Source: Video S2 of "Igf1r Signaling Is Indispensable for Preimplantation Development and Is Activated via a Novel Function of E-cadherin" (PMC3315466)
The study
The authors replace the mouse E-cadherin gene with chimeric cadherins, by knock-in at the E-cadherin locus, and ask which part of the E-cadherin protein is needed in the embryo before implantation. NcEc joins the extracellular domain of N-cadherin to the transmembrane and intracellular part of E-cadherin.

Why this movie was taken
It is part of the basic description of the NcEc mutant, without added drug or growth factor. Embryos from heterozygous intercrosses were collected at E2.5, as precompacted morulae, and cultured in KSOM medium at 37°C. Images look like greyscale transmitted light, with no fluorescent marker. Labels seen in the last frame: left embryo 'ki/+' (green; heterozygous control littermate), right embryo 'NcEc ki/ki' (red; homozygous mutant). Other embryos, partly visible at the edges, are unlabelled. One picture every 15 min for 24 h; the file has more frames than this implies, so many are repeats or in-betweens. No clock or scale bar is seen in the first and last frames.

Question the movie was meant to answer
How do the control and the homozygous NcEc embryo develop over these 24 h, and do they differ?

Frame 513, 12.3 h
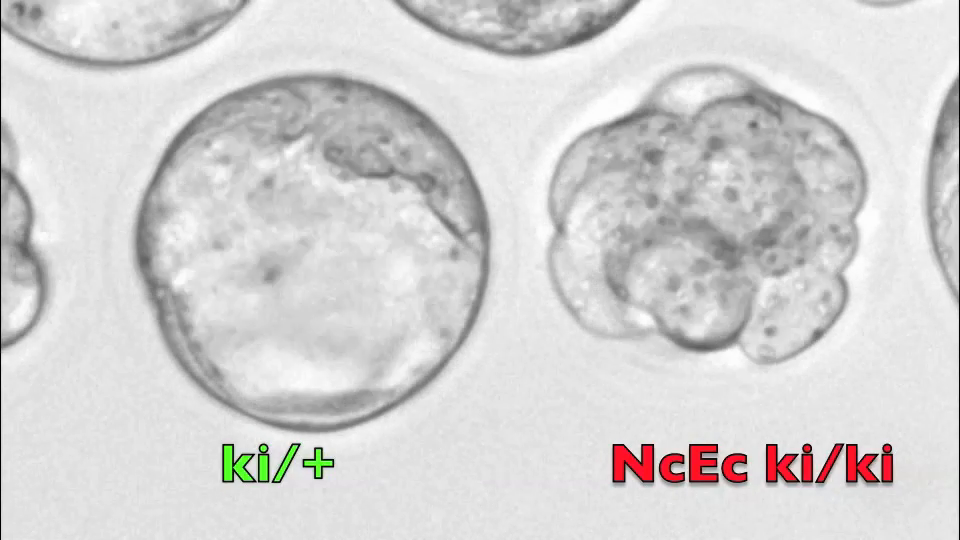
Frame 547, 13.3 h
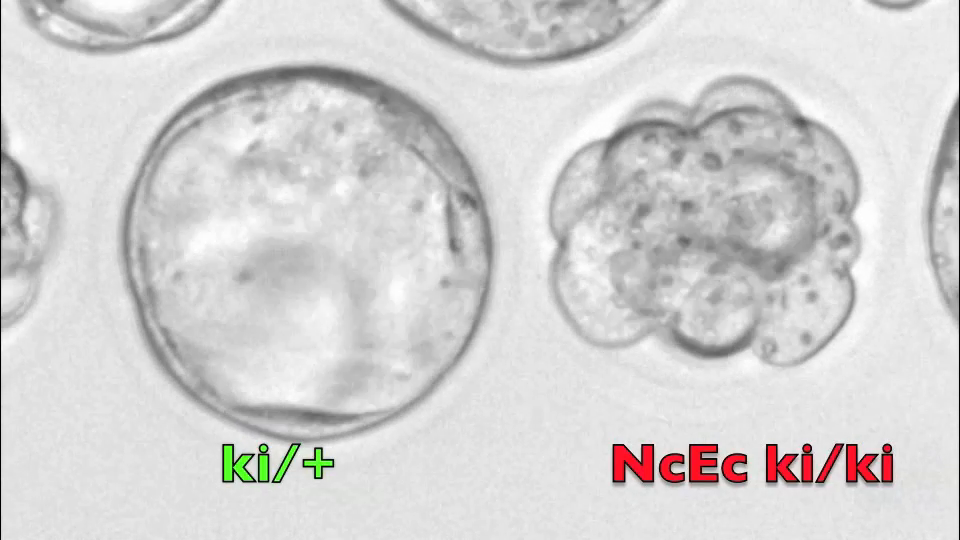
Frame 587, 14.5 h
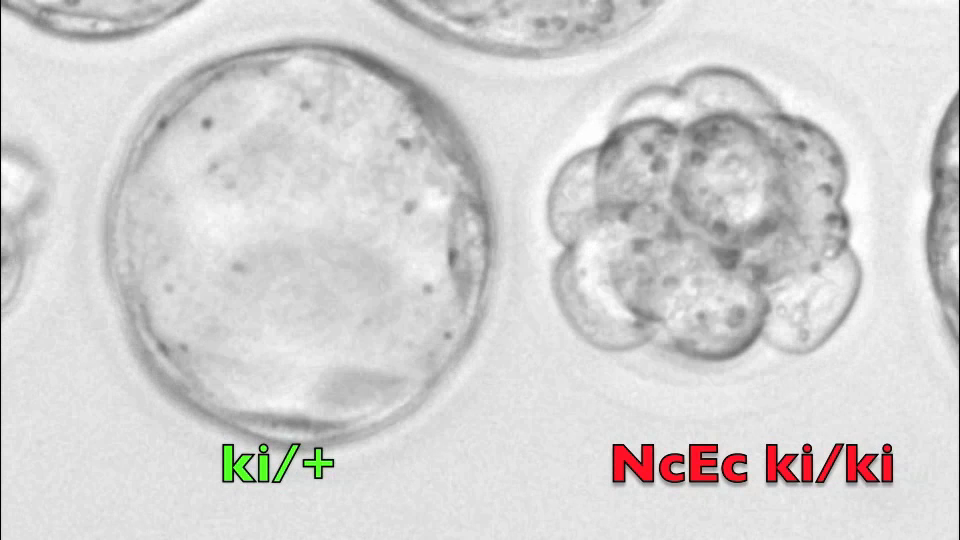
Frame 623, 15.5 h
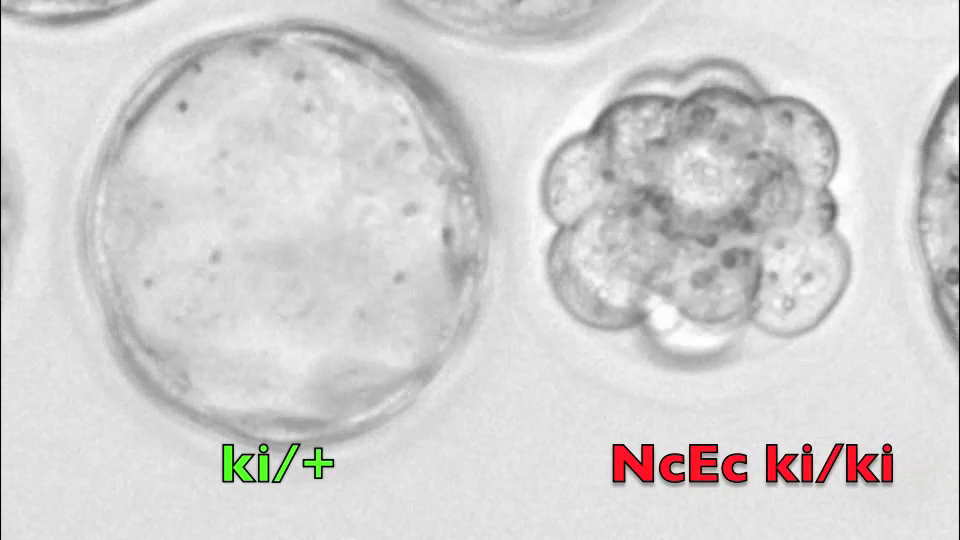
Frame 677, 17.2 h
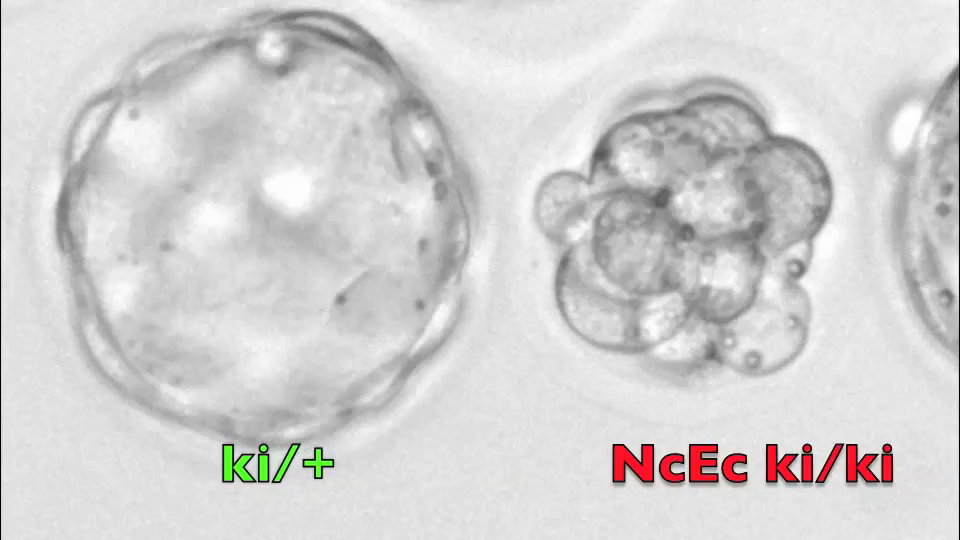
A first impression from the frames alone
The control refills about two to three times faster than it first inflated, even after passing its old size. Seen: rough outline widths on the contact sheets are about 183 units at 12.3 h, 210 at 15.8 h, 152 at 17.4 h, 184 at 18.3 h, 210 at 19.8 h and 221 at 20.5 h. Treated as spheres, net volume gain per labelled hour is roughly two to three times higher after the collapse than in the slow expansion before it. It stays high from 19.8 to 20.5 h, when the embryo is already wider than before. Established: blastocoel growth is the balance of ion-driven influx and leak against wall and zona resistance. Inference: relief of pressure alone should give fast refilling only at small size. Continued fast growth beyond the old size suggests more transport, less leak or a softened zona. The notes recorded refilling but did not compare the rates.

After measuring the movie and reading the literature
One embryo refilled twice as fast after collapse
In one control mouse embryo the fluid cavity collapsed and then swelled about 2.2 times faster per picture than before, but of seven refills measured in three embryos this is the only one that is clearly two-fold, and the movie's clock is uncertain.

Two tests the claim needs are missing or went against it. Original timestamps are not available, so all rates are per picture. And repetition is poor: of seven refills measured in three control embryos, one is clearly two-fold; five are faster than the growth before them, two are not.

The one clear case is the large collapse in this movie. Before it, the control's diameter rises steadily, 364 to 433 px at 2.84 px per picture (frames 535-661). After falling to about 300 px it rises at 6.2, 6.7 and 5.6 px per picture (705-800). For a sphere this is a 2.0 to 2.35-fold rise in gain per unit surface. Over the same sizes it needed 24 pictures before and 11 after. Small size alone does not explain it.

'Past its old size' is overstated. The old maximum was 433-442 px, regained only at frame 789; around then the rate dips to 4.3 +-0.8. It grows further, but by about frame 800 cells bulge from the outline and the tracing is poor. The same embryo's second refill ran at only 3.0 px per picture, and an early minor one at 3.9 against 3.0.

Elsewhere the effect is weak. The untreated S1 control was about 1.4 times faster after one collapse and no faster after the next. The iloprost-treated S3 control was 1.4 to 3.6 times faster, depending on which earlier stretch is the baseline, since it was already speeding up before collapse.

The cause is untested. A ring, probably the zona, stays at about 392-408 px around the shrunken embryo, so refilling inside a stretched, slack shell after pressure relief is the simplest reading. It does not explain why growth keeps up at 381-417 px. Two earlier readings of the ring were larger and less certain. Softening, more inflow and early hatching remain open.

The clock is the main threat. The movie holds about 162 pictures against 97 expected; other movies with the same caption hold about 52 to 165. The neighbouring mutant changes faster per picture from frame 645 to about 820, overlapping the fast refill. Yet the control's growth did not change at 645, so the match is incomplete.

The paper mentions expansion and collapse only in passing; Figure 2 plots no rates. Re-expansion rates are studied in human and mouse blastocysts; the nearest paper I opened relates them to trophectoderm cell number (also 38). What is left as new is a matched-size comparison in one embryo. I score it low.

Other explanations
1. Longer picture intervals after the collapse (about 25%). For: picture count does not fit the caption; movies hold about 52 to 165 pictures under the same '24 h'; the main movie jumps at 459->465. The neighbouring mutant changes more per picture (mostly 9-11 in 565-639, 14-19 in 645-805, mostly 11-13 after 823), much the same period as the fast refill, and both slow down late. Against: the mutant's step begins at 645 while the control still grows at its old rate (615-661: 3.04); dying, blebbing cells would also raise it.
2. More transport with age or more trophectoderm cells (about 15%). Against: the same embryo's later refill is slow (3.0 px/picture).
3. Less leak after resealing (about 5%). Against: it collapses again.
4. Focus, halo or zona included in the outline (about 5%). A constant offset does not change slopes that differ 2.2-fold, but a changing focus was not excluded.

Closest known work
Nearest opened: PMC6334947 (passages), frozen-thawed human blastocysts filmed; early re-expansion rate rises with trophectoderm cell number; contractions scored. Same: re-expansion rate as a measured quantity. Differs: human, after thawing; no before/after rate in the same embryo in the passages I saw.
Also opened: PMC12043133 (passages), mouse blastocyst area every 20 min with trophectoderm sodium and ouabain; no refill-versus-earlier-growth rate in the passages seen. It cites Niimura 2003 on contractions in mouse blastocysts, not opened and the likeliest place for refill times.
Abstracts only: PMC6773445, zebrafish ear vesicle, pressure inhibits inflow and feedback changes growth rate; PMC11595650, human expansion and zona thinning.
Left as new: only a matched-size comparison, two-fold in one refill of one embryo.

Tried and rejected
First automatic outline locked on inner structures before frame 529 and on the zona ring at 685-695; redone with tighter starts. S3 tracking drifted; redone with hand-set keyframes. S3 as a clean repeat was rejected on rechecking: its growth just before the collapse was itself fast (about 2.65 px/picture). S6 +/+ too noisy; the S9 trace did not complete. The mutant's picture-to-picture change as an independent clock did not settle the timing. First inflation could not be the 'before' rate because of the jump at 459->465. Not done: original timestamps, an independent growth clock from other blastocysts, pressure, leak or ouabain tests; none can be done from these files except perhaps the neighbours, which are mostly out of view.

